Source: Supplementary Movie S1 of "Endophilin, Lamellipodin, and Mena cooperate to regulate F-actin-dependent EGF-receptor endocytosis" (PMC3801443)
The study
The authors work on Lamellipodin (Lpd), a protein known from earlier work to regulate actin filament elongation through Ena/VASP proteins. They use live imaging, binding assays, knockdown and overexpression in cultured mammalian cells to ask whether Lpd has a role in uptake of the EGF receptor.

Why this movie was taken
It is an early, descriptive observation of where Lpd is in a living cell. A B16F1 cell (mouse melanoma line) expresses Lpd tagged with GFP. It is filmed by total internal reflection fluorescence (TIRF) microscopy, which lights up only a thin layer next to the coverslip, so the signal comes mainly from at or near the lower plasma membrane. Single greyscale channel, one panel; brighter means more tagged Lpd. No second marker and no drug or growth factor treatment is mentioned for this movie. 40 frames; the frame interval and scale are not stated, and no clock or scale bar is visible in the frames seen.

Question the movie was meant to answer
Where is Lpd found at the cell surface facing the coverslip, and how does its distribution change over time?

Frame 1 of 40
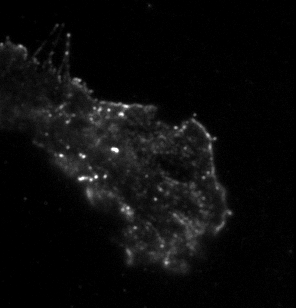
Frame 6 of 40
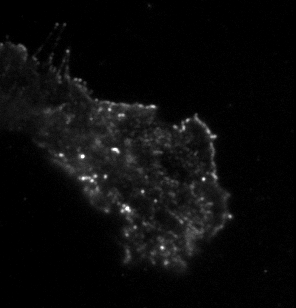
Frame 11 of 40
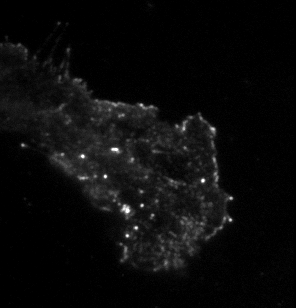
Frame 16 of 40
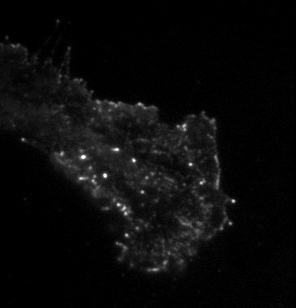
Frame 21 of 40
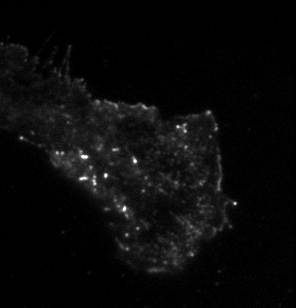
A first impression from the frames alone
The corner spike may arise after Lpd tips drift sideways along the edge and converge. Seen: an Lpd dot at the corner's apex in frame 1 drifts along the upper edge toward the front for about 20 frames without lengthening much. A dot on the upper front slides toward the same corner over about frames 1-18. Frames 18-19 show two close foci at the corner, frame 21 shows one bright focus, and from about frame 22 that focus moves outward as the tip of the spike. The notes describe only the outward phase. Established: filopodia can start from lamellipodial filaments whose tip complexes drift laterally and fuse before elongating. Inference: Lpd clusters may mark that fusion step. The identity of the second dot is uncertain, because a dot also remains on the front just below the corner after frame 21.

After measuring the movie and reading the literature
Two Lamellipodin dots appear to merge into a spike
In one melanoma cell, two small Lamellipodin dots at the ends of a bright strip of cell edge slide together over 20 frames and give way to a single dot that leads a growing spike; this was seen for one of the two spikes whose start could be followed, and resembles a known way of making filopodia.

What cannot be tested comes first. With one Lpd channel, no time scale and one event, the movie cannot show that actin bundles or tip complexes fuse. The available intensity test is only weakly favourable.

What is seen: two Lpd dots at the front's upper corner converge. The upper dot moves along the upper edge from (194,114) to (205,114) by frame 19; the front dot climbs from (214,138) to (210,113) by frame 20. Their separation falls from 30 to 4.5 px. Frame 21 shows one focus near the midpoint, which at once moves outward as the tip of the spike and reaches (209,100) by frame 30. The first reader feared that the front dot never left. It is a different dot: the two coexist in frames 15-20.

Count: of two spikes whose start could be followed, one came from a converging pair. The right-hand spike came from a single focus, and its lower neighbour stayed apart and faded. Merger is therefore not required for a spike in this cell.

Evidence against: the single focus (2289-3101 in frames 21-27) holds 0.66-0.89 of the mean pair sum and 1.3-1.8 times one parent. The right-hand spike rose 1.7-fold over six frames without merging, and a front dot rose 1.83-fold over three frames. Fits could not resolve frame 20. Replacement of one dot by the other remains possible, about 25%; I put coalescence at about 70%, resting mainly on the tracks and the midpoint position.

The dots cap an Lpd-rich facet of the lamellipodium. It advanced about 13 px while neighbouring edges moved roughly 0-6 px, so its ends would meet by geometry alone (inference). Total Lpd over ribbon and dots falls about fivefold between frames 5 and 20, so most is lost rather than collected.

The two other movies are HeLa clathrin crops with no cell edge, so repeat is untestable there. The paper uses Movie S1 only to place Lpd at lamellipodia, filopodia and vanishing spots; Figure 4 does not show this cell.

The process is known. PMC11006392 states that Lpd clusters move laterally and coalesce, citing Cheng and Mullins 2020, which I could not open. In B16F1, mDia2-tipped filopodia do the same before protruding, as do myosin X puncta and actin bundles. What remains as new is a one-event geometric detail. A real observation, low novelty.

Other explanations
1. One focus fades and the other moves or brightens into the tip (about 25%). For: A is weaker at f20 (peak 57 against 79); the f21 focus is only 2289, below the f18-20 sums; the right-hand spike rose 1844 to 3159 over 6 frames (1.7-fold) with no merger, so brightening alone is no proof. Against: new focus near the midpoint; site total without a sudden drop. The largest 3-frame rise was 1.5 in the right spike and 1.29 in the lower spike, but 1.83 in the front dot, so 1.3-1.8-fold is not outside the controls.
2. B is the persistent front dot and never reached the corner (under 3%): refuted by coexistence f15-20.
3. Corner sharpening: the drift follows from facet growth alone (about 30% as a sufficient account of the drift; compatible with coalescence). For: facet kinematics. Against: both start as small dots standing clear of the edge.
4. Drift, focus or frame artefact (under 2%): an internal dot at (210-211,136-137) stays put from f11 to f30 while A and B move in different directions.

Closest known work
Nearest OPENED, for the protein: PMC11006392. It states that Lpd clusters, citing Cheng & Mullins 2020, are recruited to the membrane, move laterally and coalesce into larger puncta, and describes size-dependent splitting. Same: Lpd and the behaviour. Differs: a second-hand statement; its own data are TOCA-1 in Xenopus neurons.
Nearest OPENED, for the sequence and cell: PMC2229861: B16F1, mDia2 fluorescence condenses to dots at small filopodia, one moves laterally, they fuse, and the product protrudes extensively. Differs: mDia2, not Lpd.
Cheng & Mullins 2020 (Mol Biol Cell 31:2021-2034; PMC7543073 by the a check reference list): NOT opened. From memory, a lead only: Lpd clusters in B16F1 precede filopodia tip complexes, which grow by fusing.
PMC5651867 (opened): lateral movement and fusion of two myosin X puncta in filopodium formation. PMC7296148 (opened): laterally drifting bundles collide, zipper and grow, attributed to convergent elongation. PMC10022686 (opened): Lpd follows Myo10 at filopodia tips; no fusion in passages read. PMC4543927, PMC4589889, PMC10047565, PMC7239657 (opened): fusion of Lpd foci not found in passages read.
Left as new: only the one-event geometric detail (dots at the ends of a facet that outgrows itself, with loss of ribbon Lpd).

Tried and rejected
Two-Gaussian fits at f17-23: components hit the width limit, and two components were preferred even after the merger (f21-23), so they cannot tell two foci from one. Intensity additivity as proof of fusion: rejected (0.66-0.89 of the mean sum; comparable rises in controls). Merger as a rule in this cell: rejected, the right spike grew from one focus and its lower neighbour stayed apart and faded. Ribbon Lpd all condensing into the tip: rejected, fivefold loss from f5 to f20. Front edge reading at y 140 does not advance by f19, and late drops at y 150 are threshold failures. Source papers: ten searches and one guessed id did not open Cheng & Mullins.

